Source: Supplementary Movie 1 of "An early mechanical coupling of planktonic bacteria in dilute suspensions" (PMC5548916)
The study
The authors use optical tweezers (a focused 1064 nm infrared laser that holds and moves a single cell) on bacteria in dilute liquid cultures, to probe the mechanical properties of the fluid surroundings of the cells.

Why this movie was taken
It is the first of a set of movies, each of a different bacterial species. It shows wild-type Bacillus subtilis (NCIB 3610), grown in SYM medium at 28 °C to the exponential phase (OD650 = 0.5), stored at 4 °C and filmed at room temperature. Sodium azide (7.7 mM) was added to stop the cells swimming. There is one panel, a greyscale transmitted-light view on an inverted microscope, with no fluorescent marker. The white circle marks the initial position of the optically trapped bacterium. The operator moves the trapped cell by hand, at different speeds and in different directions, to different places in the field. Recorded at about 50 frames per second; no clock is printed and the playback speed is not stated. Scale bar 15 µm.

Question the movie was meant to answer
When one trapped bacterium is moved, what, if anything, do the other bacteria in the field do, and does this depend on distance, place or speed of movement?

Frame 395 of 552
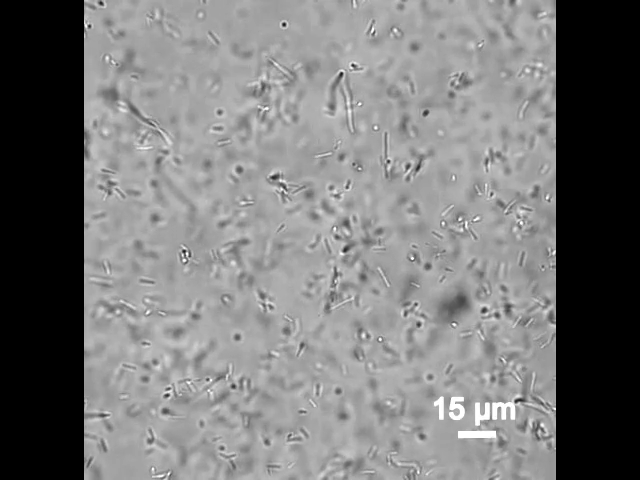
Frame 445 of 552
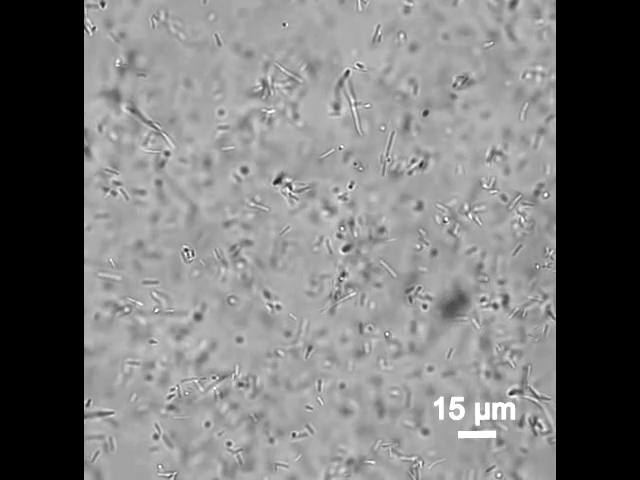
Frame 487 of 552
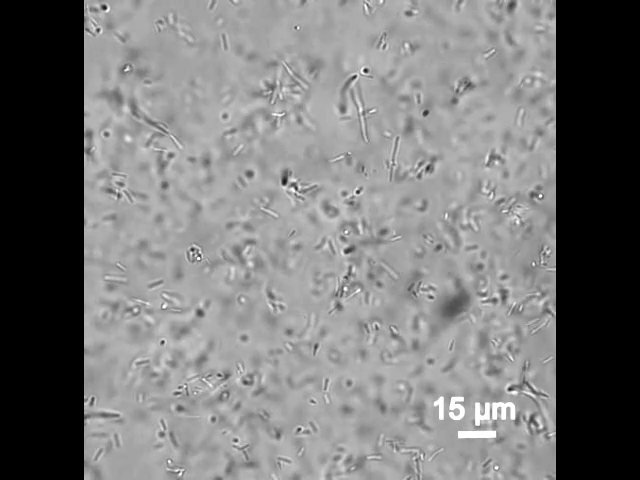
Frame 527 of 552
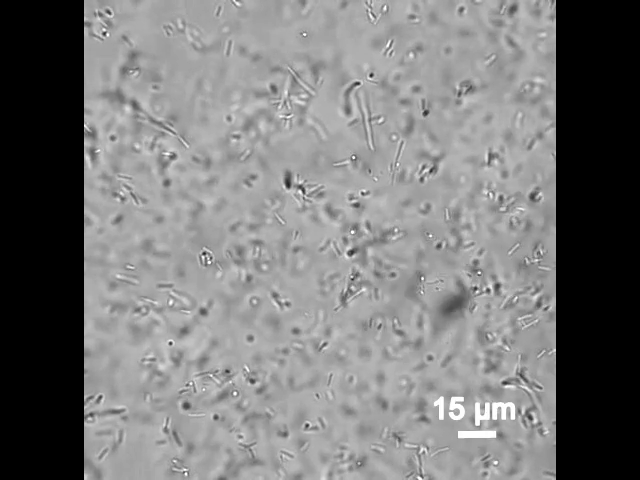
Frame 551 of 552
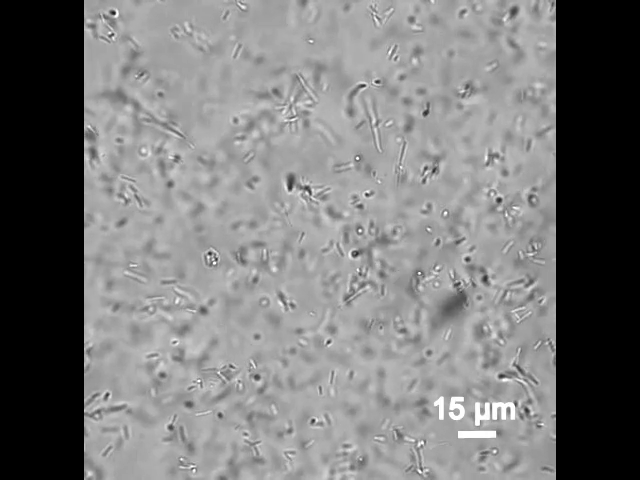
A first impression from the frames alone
Cells keep gathering with no strokes and after the trapped cell has tipped flat. Seen: inward movement continues at about the stroke-time pace although nothing is driven and the formerly trapped cell changes from an end-on spot to a flat rod. Azide makes active swimming unlikely (background and established). Inference: either stored network tension, a slow contraction of polymer, or an effect of a laser still on (heating, convection, thermophoresis of polymer). It is an unplanned long-range effect that could contaminate the coupling measurement.

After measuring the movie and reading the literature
Bacteria kept gathering in one stroke-free pause
In one of two pauses when no bacterium was being moved, bacteria across a roughly 180-micrometre field kept drifting inward, while in the other pause they drifted outward; a slow side-effect of the trapping laser is the likeliest cause, but whether the laser was on is not recorded.

The tests that would settle the cause are missing: the movies opened contain no empty-fluid, shutter, power or depth control, and the laser state is unrecorded in both pauses.

What is seen is firm. When strokes stop near frame 476, the other bacteria go on gathering. Flow divergence is negative in 5 of 5 windows at 478-498, mean -9.2e-4 per frame, against about -6.4e-4 in the preceding strokes; 96% of blocks move inward. The cell that had been held end-on lies flat by about frame 500. The first reader's observation stands.

It is, however, one of two pauses. In the other, frames 338-407, the field moves outward in 14 of 14 windows (+4.7e-4). Before that, inflow ran at about -11e-4 from frame 58 to 337, whether strokes were slow or fast. The two sign changes, at about 337 and 408, take only a few frames and lie close to the release of held cells and the capture of a new one. Sharpness and brightness do not jump.

A network relaxing stored tension should not draw cells in after one release and push them out after another. A laser left on during the second pause but off during the first would explain the difference; that is inference. Inward speed rises with distance, as in laser-heated convection that draws E. coli from hundreds of micrometres and reverses with focal depth (PMC8367256). The paper kept the trapping plane at least 80 um from the walls, so movies may lie on either side of a roll's middle. I put a laser-driven flow at about 60%, convection specifically at about 45%.

Several results count against this. Convection should stop, not reverse, when the laser goes off; elastic recoil or a background outflow would be needed. The fitted sink does not reliably follow the trap: methods disagree by more than 150 px early on, and in the pause it lies nearer the dropped cell than the next captured one. Of five other movies, one flows weakly inward (E. coli), three outward (V. ruber, S. aureus, P. aeruginosa), and one could not be measured. Species and focal height are confounded.

In the passages and Fig. 2 that I read, the paper reports coupling but neither a field-wide drift nor heating; it notes that released passive cells sometimes 'drifted too far'. The steady flow is separate from the in-phase response to strokes, so it does not overturn the coupling claim, though it could bias slow displacement measurements. It is probably a new instance of a known tweezers side-effect, with its cause untested here.

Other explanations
1. Stored network tension or slow contraction, no laser needed (about 15%). For: inflow continues after the cell is dropped and the sink lies near the dropped cell. Against: the other pause goes outward; no decay over 476-498 (-9.0 to -10.6).
2. Optical pull compacting a gel, with elastic recoil when the laser is off (counted within the laser-driven 60%, about 15%). For: reversal at 338-407, its source (330-350,135-155) near the earlier sink (370-400,155-165), slight slowing 5.1 to 4.3; recoil about 3% against about 32% inward area strain (integrated from a check, inference). Against: inward speed does not fall with distance; the slowing is within scatter (2.9-7.8).
3. Drainage, evaporation, background (lamp) convection or focus drift (about 20%). For: a steady outward background would explain 338-407 and three outward movies. Against: two sign changes within a few frames close to trap events; no sharpness step. The first reader's refutation test (laser never on) is not available.
4. Swimming (under 2%): azide, coherent motion.

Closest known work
PMC8367256 (opened, passages): local laser heating at a plasmonic fibre draws E. coli across a 570 um frame by toroidal convection; prompt on/off, direction reverses with focal depth, in-plane speed rises with distance to about 200 um. Same: field-wide inflow and rising radial profile. Differs: absorbing metal structure, not 1064 nm tweezers, no polymer-bearing B. subtilis culture. Left as new: only that such a flow seems to be present in this coupling movie, plus the outward phase at 338-407.
PMC5548916 (source, opened): coupling only.
PMC7644619 (abstract only): laser-induced convection and thermophoresis of beads and cells; speed depends on suspension height.
PMC5700206 (abstract only): 1064 nm traps heat by about 1 C per 100 mW, sometimes 4 C.

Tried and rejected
Uniform stage or camera drift (no divergence). Focus step at the switches. Strokes as sole cause (inflow in one stroke-free pause). Claim that the sink tracks the trap: dropped, fits disagree. Claim that the sink marks the next captured cell: dropped, it is nearer the dropped cell. Claim of a general inward drift: dropped, 3 of 5 movies outward. First multi-movie script returned nothing and was replaced. Movie 5 zero divergence is treated as untestable.

